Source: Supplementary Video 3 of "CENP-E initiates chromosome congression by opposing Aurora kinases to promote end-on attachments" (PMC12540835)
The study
The authors film human cells in mitosis while changing the activity or amount of CENP-E (kinesin-7), and track kinetochores and centrosomes to ask how chromosomes near the spindle poles (polar chromosomes) get to the spindle equator.

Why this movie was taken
It shows the two CENP-E-perturbed conditions; control and reactivated cells are in another movie. Non-transformed human RPE-1 cells stably express CENP-A-GFP (marks kinetochores) and centrin1-GFP (marks centrioles at the centrosomes). Both markers are GFP, so colour does not tell them apart: it codes depth in the maximum projection. Left panel: CENP-E depleted by siRNA. Right panel: CENP-E motor continuously inhibited with the small molecule GSK923295 (80 nM). Live lattice light-sheet microscopy. The printed clock runs from 00:00 to 338:00, apparently min:s. The right panel is black in the last frame. Scale bar 5 µm.

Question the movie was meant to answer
When CENP-E is missing or inactive, what do the polar chromosomes do during mitosis, and when?

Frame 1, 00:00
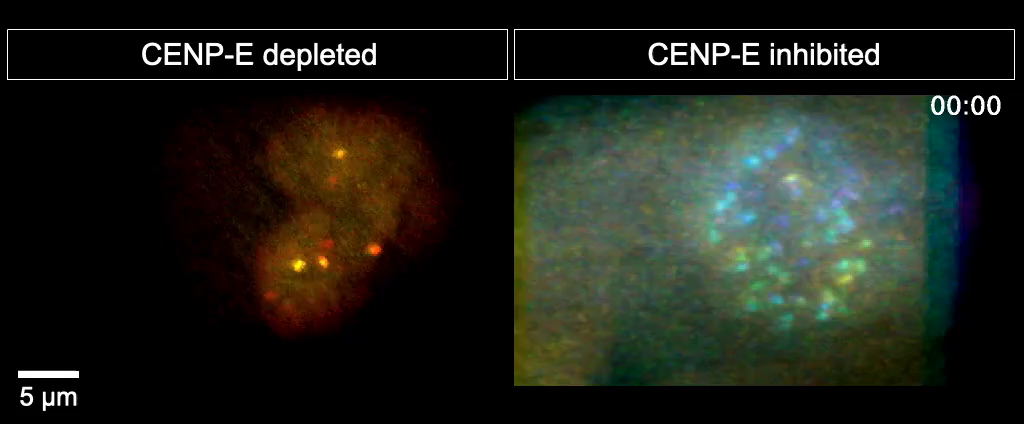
Mitosis must move every chromosome to the spindle equator before the sister chromatids separate. Each chromosome carries paired kinetochores, marked here by CENP-A-GFP, which capture microtubules growing from two centrosomes, whose centrioles carry centrin1-GFP. Chromosomes caught near a pole are first held there, largely by dynein and minus-end-directed transport. In other work, CENP-E, a plus-end-directed kinetochore kinesin, helps them leave the pole and reach the equator, while unattached kinetochores keep the spindle checkpoint active and delay anaphase. The experiment asks what polar chromosomes do when CENP-E is absent, or present but with its motor blocked. The two cases could differ, because an inhibited motor still occupies the kinetochore.

Neither cell has a metaphase plate yet. In the inhibited cell, dozens of CENP-A puncta are scattered at different depths through a rounded region about 13 by 17 µm, the size of a nucleus, so the chromosomes are unaligned, probably in prophase or just around nuclear envelope breakdown. In the depleted cell, diffuse signal fills two rounded lobes with only a few bright foci. These could be centrioles or bright kinetochores, since both carry GFP; the lobes may be a nucleus before mitosis, but its stage is uncertain. No polar chromosomes can be identified yet.

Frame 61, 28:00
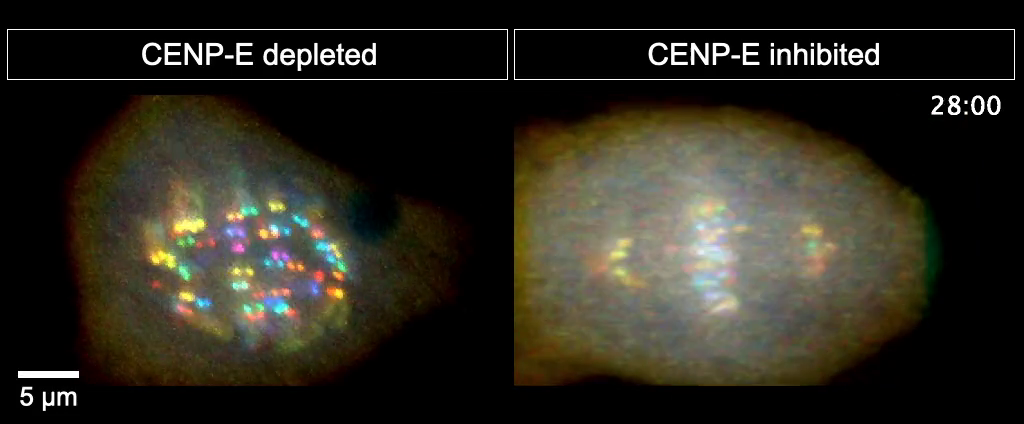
The inhibited cell has built a bipolar spindle and sorted its chromosomes into two classes. By about 14 min its kinetochores spread along one axis, and by 18 min many gather at the equator, so most chromosomes congress without CENP-E motor activity, probably through bi-orientation. By 28 min they form a compact plate, but a few kinetochore signals cluster about 8 µm away on each side. These are the polar chromosomes, probably held near the centrosomes by dynein and lacking stable end-on attachments; centriole signal may be mixed in. Both clusters persist from 22 to 28 min while the plate tightens.

The depleted cell runs later. Its lobes, probably a nucleus only partly imaged at first, lose their outline after about 14 min, suggesting envelope breakdown. Paired sister kinetochores then lie in a ring-like arrangement, with faint chromosome arms extending outward, as in prometaphase. It has no plate or clear polar group yet, so equal clock times are not equal mitotic stages.

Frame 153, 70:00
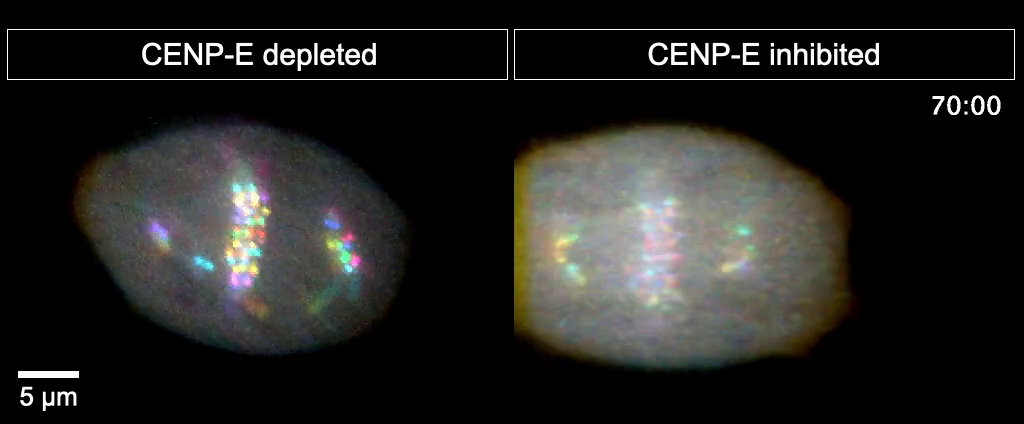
Loss of CENP-E leaves the depleted cell with the same two chromosome classes as the inhibited cell, and its polar chromosomes already start to escape. By 34 min its prometaphase ring has resolved into an equatorial group and two polar groups. Many sister kinetochores in the tightening plate pair along the spindle axis, as expected for bi-orientation, so most chromosomes align without the protein.

One pole then releases a chain of three kinetochore pairs, which string out toward the plate at 46–52 min and have all joined it by 54 min. At the opposite pole, two more pairs set off at about 64–66 min: one has joined the plate by 68 min, and the other still lies 3–4 µm from it at 70 min. This is CENP-E-independent congression, perhaps begun when end-on attachments form. Several pairs remain at the first pole and one bright signal at the second.

The inhibited cell keeps both polar clusters for all 42 minutes, so blocked motors may hinder escape more than absence does, but one cell each cannot establish that. Neither cell enters anaphase, consistent with checkpoint signalling from unattached polar kinetochores.

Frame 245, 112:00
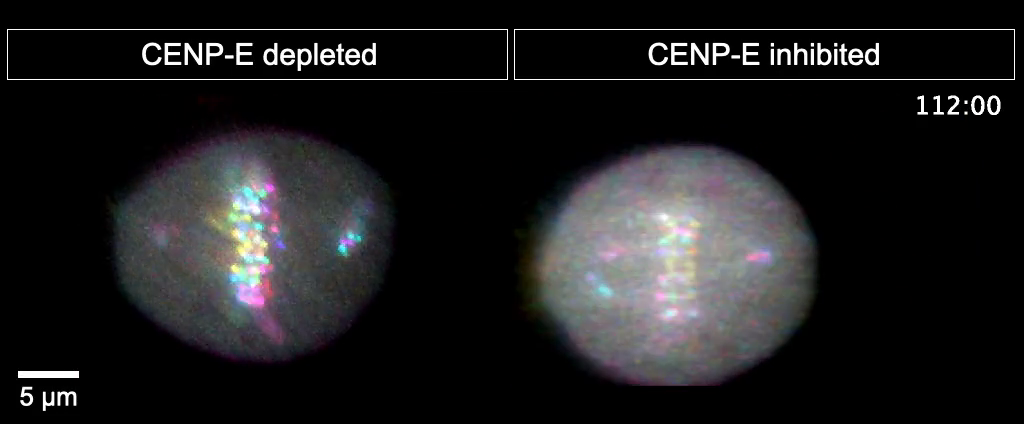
Both cells now empty their poles one chromosome at a time without working CENP-E. In the depleted cell, the midway kinetochore pair has joined the plate by 72 min. The larger opposite polar group then releases three pairs in turn, at 74–78, 78–82 and 92–96 min, the last dragging faint chromosome arms behind it. The first and last cross at about 0.7–0.8 µm/min. About two bright signals remain there. At the other pole, one bright signal with a diffuse tail fades in place by about 108 min without visibly crossing, so it may be centrioles, or a chromosome drifting out of the imaged depth.

In the inhibited cell, one pair stretches out of a polar arc at 80–82 min and probably reaches the plate's edge by 84 min. By 98–106 min, kinetochores lie between pole and plate on both sides, and by 112 min only a few polar signals remain beside a sharper plate. This weakens my suggestion that a blocked motor traps chromosomes more than loss does.

The long wait followed by crossing within minutes suggests that starting congression is the slow step. In RPE-1 cells lacking CENP-E activity, centrosomal Aurora A is reported to delay this start by raising Aurora B activity at kinetochores (PMC12540731). Neither cell enters anaphase, consistent with any remaining unattached kinetochores sustaining the checkpoint.

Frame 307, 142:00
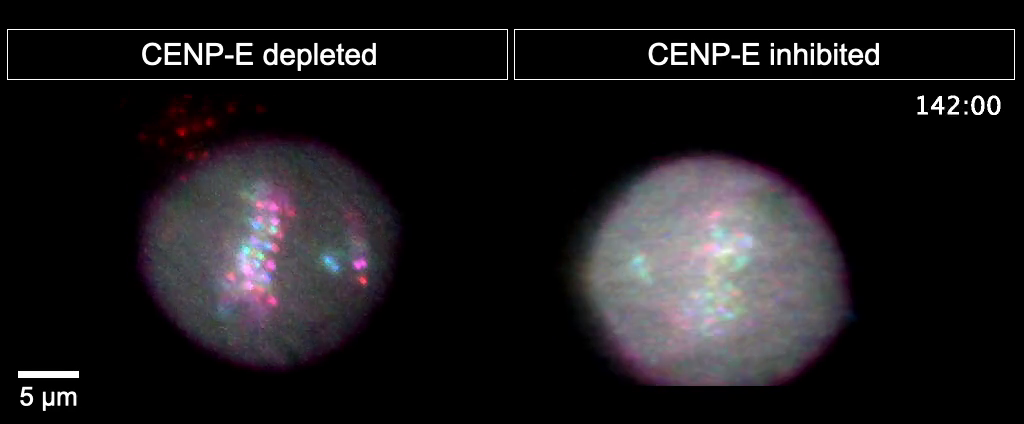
The last polar signals have become the bottleneck, and both cells stay in mitosis with no anaphase. In the inhibited cell, the kinetochore signal lying between pole and plate at 112 min is gone by 118 min and has probably joined the plate. After that, a small group near the same pole and one signal at the opposite pole barely move for about 20 minutes.

In the depleted cell, the remaining polar group stretches along the spindle from about 122 min. By 138–142 min an elongated signal, probably a sister kinetochore pair, lies about 2 µm plateward of two spots left near the pole. This may be the start of another escape, though it is still about 6 µm from the plate. The two spots could be centrioles, but a diffuse streak beside them, like chromosome arms, suggests that at least one is a kinetochore.

The inhibited cell's plate, crisp until 128 min, then loosens into a broader, looped pattern, and the far polar signal fades without moving by 140–142 min. Spindle tilting probably explains both, but true loss of alignment during the long arrest is possible.

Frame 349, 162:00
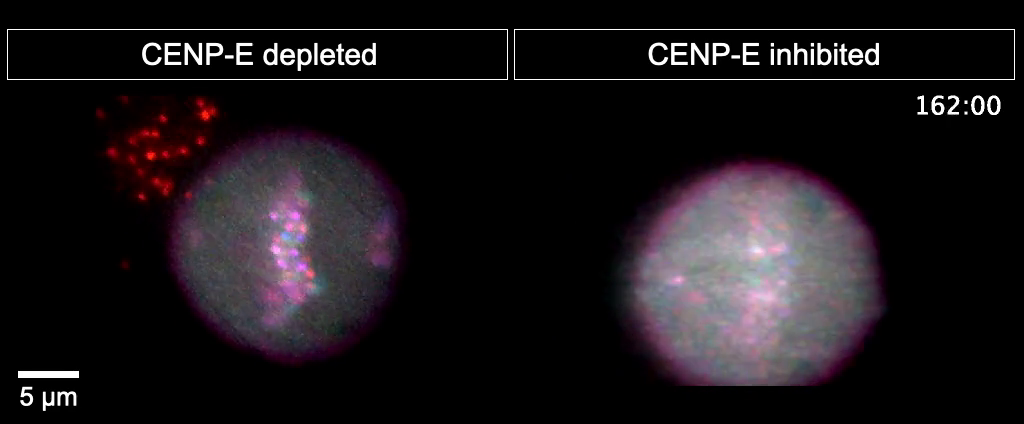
The depleted cell completes another late congression without CENP-E. The elongated kinetochore signal that had left its pole waits about 6 µm from the plate until 144 min, lies about 2.6 µm away at 148 min, and is no longer separate by 150 min. That is a run of roughly 0.9 µm/min after a long wait, which probably begins once end-on attachments stabilise and microtubule dynamics or other plus-end-directed forces can act.

One bright signal stays near that pole. A diffuse streak, like chromosome arms, trails from it at 146–150 min, so it probably belongs to a chromosome and not only to centrioles. By 162 min the bright signal is lost, but diffuse streaks remain about 7–8 µm from the plate. The chromosome has therefore more likely shifted in depth than congressed.

The inhibited cell's polar group is still 6–7 µm from the plate, as a bright spot and a fainter one; centrioles may contribute. Its plate narrows again by 148–152 min, favouring spindle tilt over lost alignment. Neither cell enters anaphase.

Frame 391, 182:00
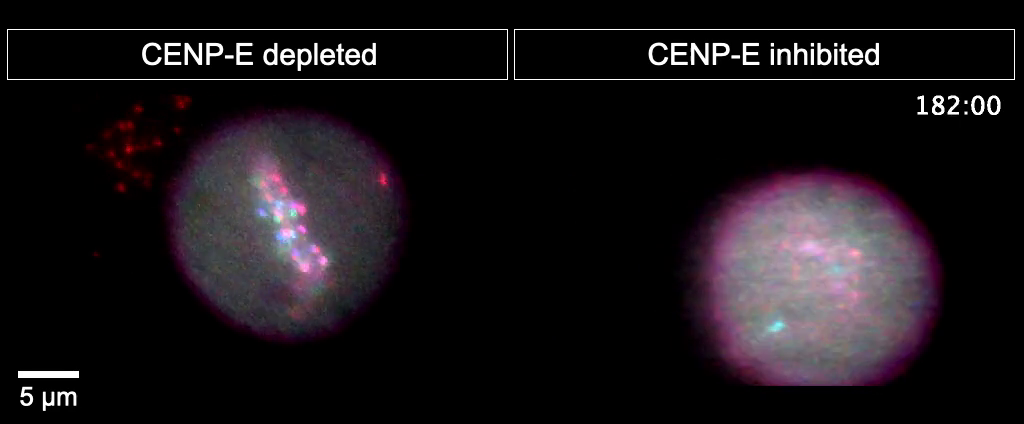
The depleted cell brings in what appears to be its last visible polar chromosome, again without CENP-E. A kinetochore pair comes back into view near the pole at 164–166 min, about 6 µm from the plate. Its two sister kinetochores lie along the spindle axis, with faint signal, probably chromosome arms, trailing poleward. The pair is about 4.5 µm from the plate at 170 min and under 3 µm at 172 min, touches its edge by 174 min and is no longer separate by 176–178 min. That averages roughly 0.5 µm/min, rising to about 0.8, consistent with movement on end-on, probably bi-oriented attachments. The compact spot left near the cortex at 182 min is probably a centrosome.

The inhibited cell keeps an elongated signal about 6 µm from its plate. This could be a stuck kinetochore pair or a pair of centrioles. Its plate tilts and loosens again while this signal shifts with it, suggesting spindle rotation. Neither cell enters anaphase, so the depleted cell's checkpoint may not yet be satisfied, or anaphase may simply lag behind alignment.

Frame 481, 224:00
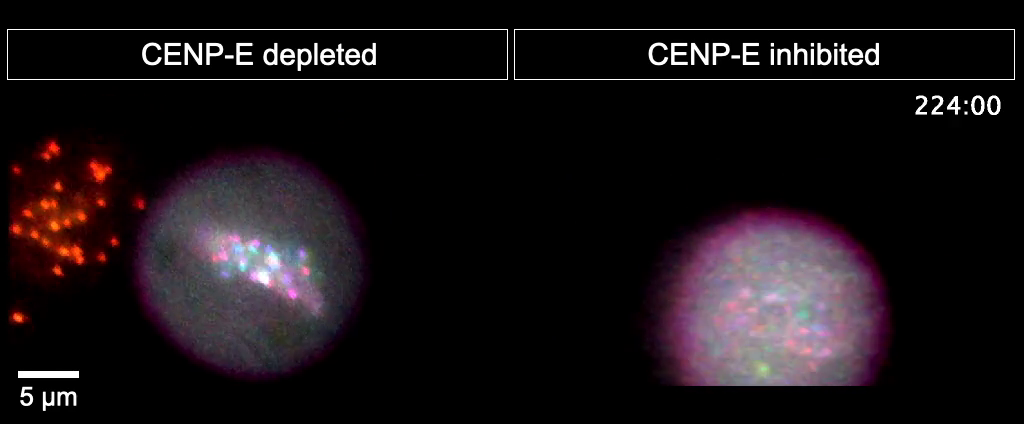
Both cells remain in metaphase-like arrest. The depleted cell holds its plate for over 40 minutes after the last visible polar chromosome joined it. A control cell filmed in the same way separates its sisters only 6–8 minutes after its plate forms, so checkpoint signalling probably persists here, perhaps from immature attachments or an unseen chromosome; imaging stress is another possibility. The plate turns by about 45° with the spindle, always in the same direction, and its kinetochores look somewhat broader by 224 min, but sisters have not separated into two sets. Kinetochores briefly visible at its edge do not re-form a polar group.

The inhibited cell's plate narrows to a line about 5 µm long by 216 min, then appears as scattered puncta across about 8 by 5 µm at 224 min. The compact polar signal, which fades and returns, is now nearer the kinetochore group's centre, about 4 rather than 6 µm. That foreshortening favours spindle tilt. Cohesion fatigue remains possible: in RPE-1 cells given a CENP-E inhibitor, chromosomes scattered this way in about a third of cells, on average some six hours into mitosis (PMC3149067). The signal's persistence at one spot fits centrioles, but a stuck kinetochore is not excluded.

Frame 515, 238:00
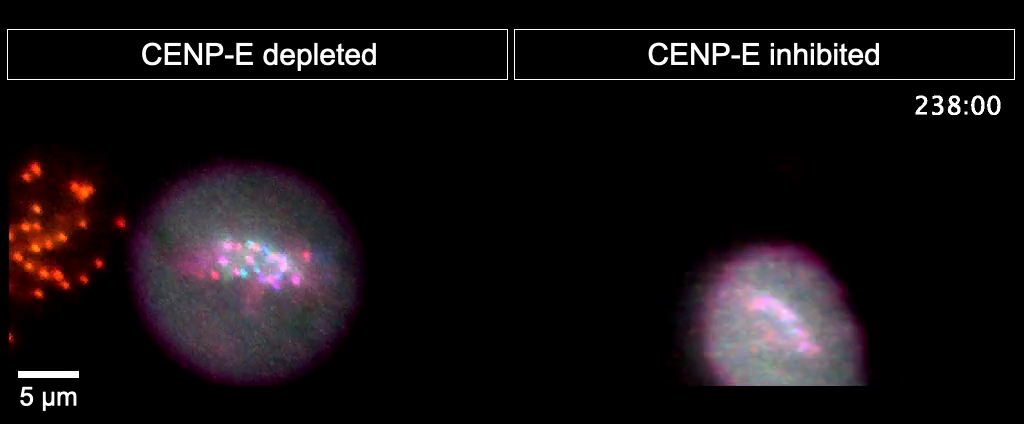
The inhibited cell has probably escaped its long arrest and divided without CENP-E motor activity. From 226 min its kinetochores shift toward the cut-off edge of the field and draw into a band, making cohesion fatigue at 224 min less likely. A second row lies about 2–4 µm from that band, at the edge itself, at 226–230 min and is gone by 234 min. It could be the other sister set leaving the field, or only the far side of a tilted plate.

As the cell deforms, it pushes out a large kinetochore-free lobe on one side by 230 min. By 234 min the visible cell body is smaller, with an outline that flares at the cut-off edge like the neck beside a cleavage furrow, and by 238 min its kinetochores form a smooth arc about 7 µm long. This fits one sister set after anaphase. The lobe, which looks separate at 234 min and then disappears, is probably a bleb, as cortical tension shifts during cytokinesis. A rotated plate in a blebbing, stressed cell remains possible, as does exit with the last polar signal unaligned.

The depleted cell keeps one compact metaphase plate, still turning the same way. Faint signals near a pole come and go, probably centrioles changing depth, so it still shows no anaphase.

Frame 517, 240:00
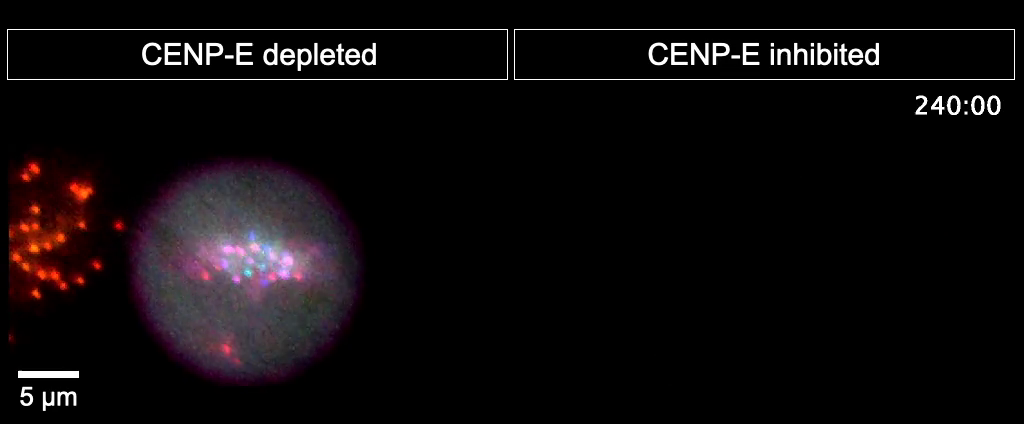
The depleted cell stays in its metaphase-like arrest, with its kinetochores still in one equatorial band and no separation into two sister sets. Two minutes is too short to expect much change, but the plate has now held for about an hour since the last visible polar chromosome joined it, so alignment without CENP-E is stable even though anaphase has not followed.

A compact signal with a short tail reappears about 7 µm from the plate, near the cortex. It was not visible at 238 min, and no kinetochore was seen travelling there, so it is probably the centriole pair at that pole returning to the imaged depth. A chromosome lost from the plate is less likely but not excluded.

The inhibited cell's record ends here: its whole panel is blank, cytoplasm included, which says nothing about the cell's fate. Its anaphase therefore remains an inference from shape and the kinetochore arc, with the second sister set never seen.

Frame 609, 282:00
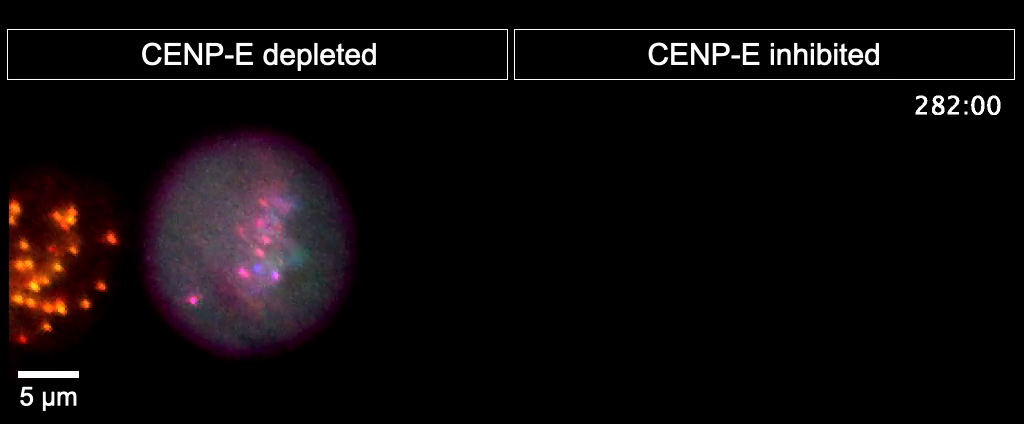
The depleted cell's spindle turns roughly 70° further inside the rounded cell but still does not enter anaphase, more than 100 minutes after its last visible polar chromosome joined the plate. This continues the same-direction turn it has made since about 172 min, now some 150° in all, and it is fastest at 250–262 min, about 3° per minute. The neighbouring cell's kinetochores keep their arrangement, so the field itself has not turned. Dynein at the cortex pulling on astral microtubules probably drives the rotation, although rolling of the whole rounded cell is not excluded. At 248–268 min the turning plate keeps two neat rows of kinetochores, as expected for bi-oriented sisters under tension, so CENP-E is not needed to hold alignment.

By 276–282 min the plate is dimmer and less orderly, which could be tilt, bleaching or early cohesion fatigue after prolonged pulling. A compact signal appears about 7 µm from it at 274–276 min. The direction of rotation suggests the opposite pole's centrioles rather than those seen at 240 min. By 282 min it has shifted well off the expected spindle axis, so spindle distortion or a lost chromosome remains possible.

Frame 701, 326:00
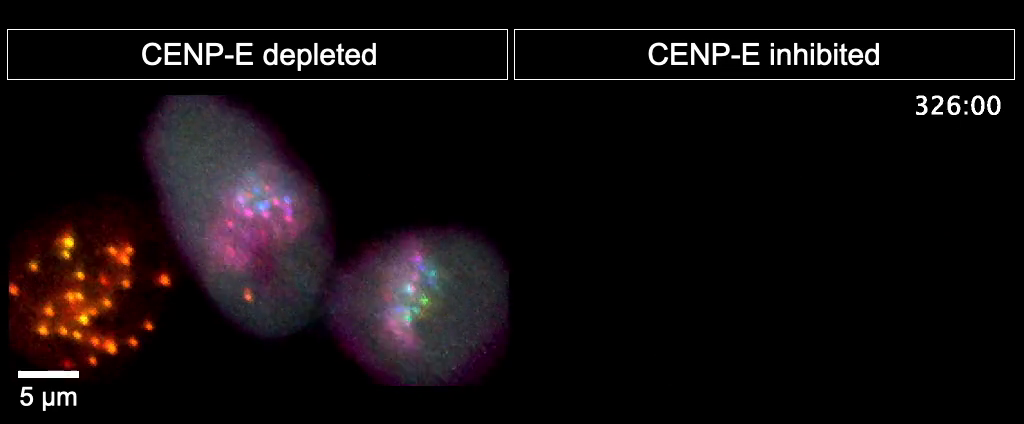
The depleted cell finally enters anaphase and divides without CENP-E, roughly two hours after its last visible polar chromosome joined the plate. Its plate persists through 298 min. By 304 min, a kinetochore group sits to one side with faint signal about 5 µm across from it, probably early sister separation. By 310 min the cell has elongated and two sister masses lie about 12 µm apart, so separase has presumably cleaved cohesin after the checkpoint switched off and APC/C became active. This outcome makes the early cohesion fatigue I suggested at 282 min less likely.

The actomyosin ring then cuts the cell nearly in two, leaving a narrow connection by 318 min. Each daughter holds a kinetochore cluster at 326 min, and no obvious lagging kinetochore lies between them.

The compact signal stays in one daughter, 5–7 µm from its kinetochores, and appears as a close doublet at 310 min. That favours centrioles, although its off-axis position leaves a missegregated chromosome possible.

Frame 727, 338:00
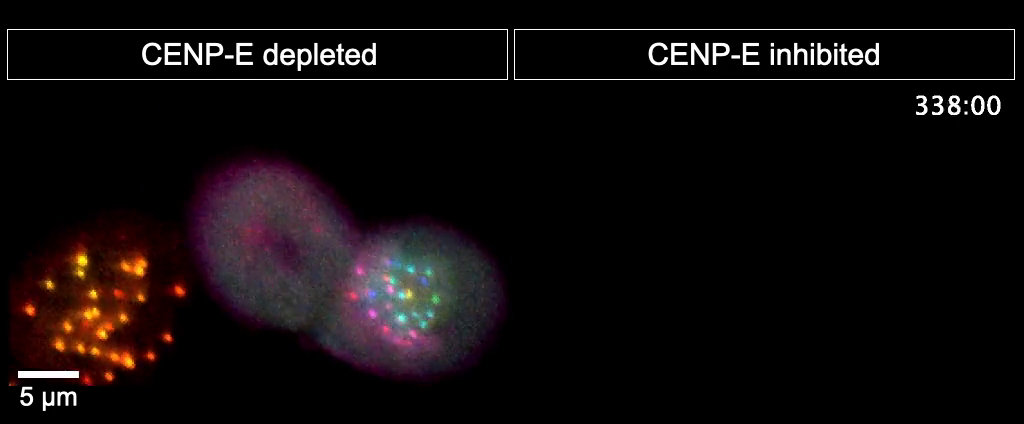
The depleted cell's daughters appear to be leaving mitosis, so losing CENP-E delayed division without preventing it. In the daughter farther from the neighbouring cell, the kinetochores loosen from a compact band about 4 µm wide into separate puncta across about 7 µm by 338 min. This fits chromosomes decondensing in a re-forming nucleus, though turning of the chromosome mass toward the viewer could contribute, and no envelope marker is present.

The other daughter shortens and rounds, and its kinetochores also spread until 332 min. Most of them have faded by 334 min, and its compact signal, still faint then, is gone by 338 min. The kinetochores' depth code had been shifting steadily, while the neighbour's kinetochores stayed bright, so this daughter probably moved out of the imaged volume; CENP-A loss is unlikely.

The daughters now press together over a broader contact. Their outlines remain distinct, favouring renewed adhesion or overlap in projection, but furrow regression cannot be excluded because final abscission was not seen.

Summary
Chromosomes congress when their kinetochores attach to microtubules from both spindle poles, and kinetochores left unattached near a pole can delay anaphase through the spindle checkpoint. Without working CENP-E, both cells still align most chromosomes early: the inhibited cell has a compact plate by 28 min, and the depleted cell, which starts later, has one by about 56 min. A minority of chromosomes stay near the poles. They leave one or a few at a time, mostly at 46–96 min in the depleted cell and 80–118 min in the inhibited one. The depleted cell's last two visible polar pairs cross at 144–150 and 166–176 min. Measured crossings average about 0.5–0.9 µm/min. This long wait and short crossing suggest that starting congression, probably by forming stable end-on attachments, is the slow step. The depleted cell then holds its plate for about two hours, separates its sisters at 304–310 min, divides, and probably begins rebuilding nuclei by 338 min. The inhibited cell probably exits mitosis at 226–238 min, just before its record ends.

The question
Polar chromosomes stay near the poles for tens of minutes to more than two hours, then congress asynchronously without CENP-E activity. In the depleted cell, all those that can be followed have joined the plate by 178 min (46–54, 64–72, 74–82, 92–96, 144–150 and 166–176 min); one polar signal fades in place by about 108 min and could be centrioles or a hidden chromosome. In the inhibited cell, most leave between 80 and 118 min; one compact polar signal remains, either centrioles or a stuck kinetochore. The movie answers partly. Delayed congression is clear, but one cell per condition cannot establish typical timing or a difference between depletion and inhibition. Shared GFP labelling, spindle tilt and the inhibited cell's lost record leave its last chromosomes and anaphase uncertain. The mechanism is not shown, and control and reactivated cells are elsewhere.

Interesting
1. The depleted cell waits roughly two hours between its last visible congression and anaphase, whereas a control cell filmed in the same way takes 6–8 min from plate to sister separation. Immature attachments, an unseen chromosome, imaging stress or weakened checkpoint silencing could explain this. The delay is clear; its cause is not. Imaging Mad1 or Mad2 with kinetochores, varying light dose and adding a brief Mps1 inhibitor would test checkpoint dependence.

2. The depleted cell's metaphase plate turns about 150° in one direction between about 172 and 282 min, fastest at 250–262 min, while the neighbouring cell's kinetochores keep their arrangement. Cortical dynein may pull more as the arrest lengthens, or the whole rounded cell may roll. I am confident of the rotation, not the cause. Tracking separately coloured centrosomes and a cortical landmark, with and without LGN or NuMA depletion, would test it.

3. Polar groups within one cell empty at different times: in the depleted cell, the last pair seen to leave one pole has joined the plate by 72 min, the other pole's only by about 176 min. The slower pole began with more chromosomes, so chance and starting number may be enough. A difference in Aurora A is less likely, since its level differed by only about 10% at most between poles of RPE-1 spindles with one centriole per pole (PMC12540731). Confidence is low with one cell. Marking the older centrosome and measuring escape times in many cells would test it.

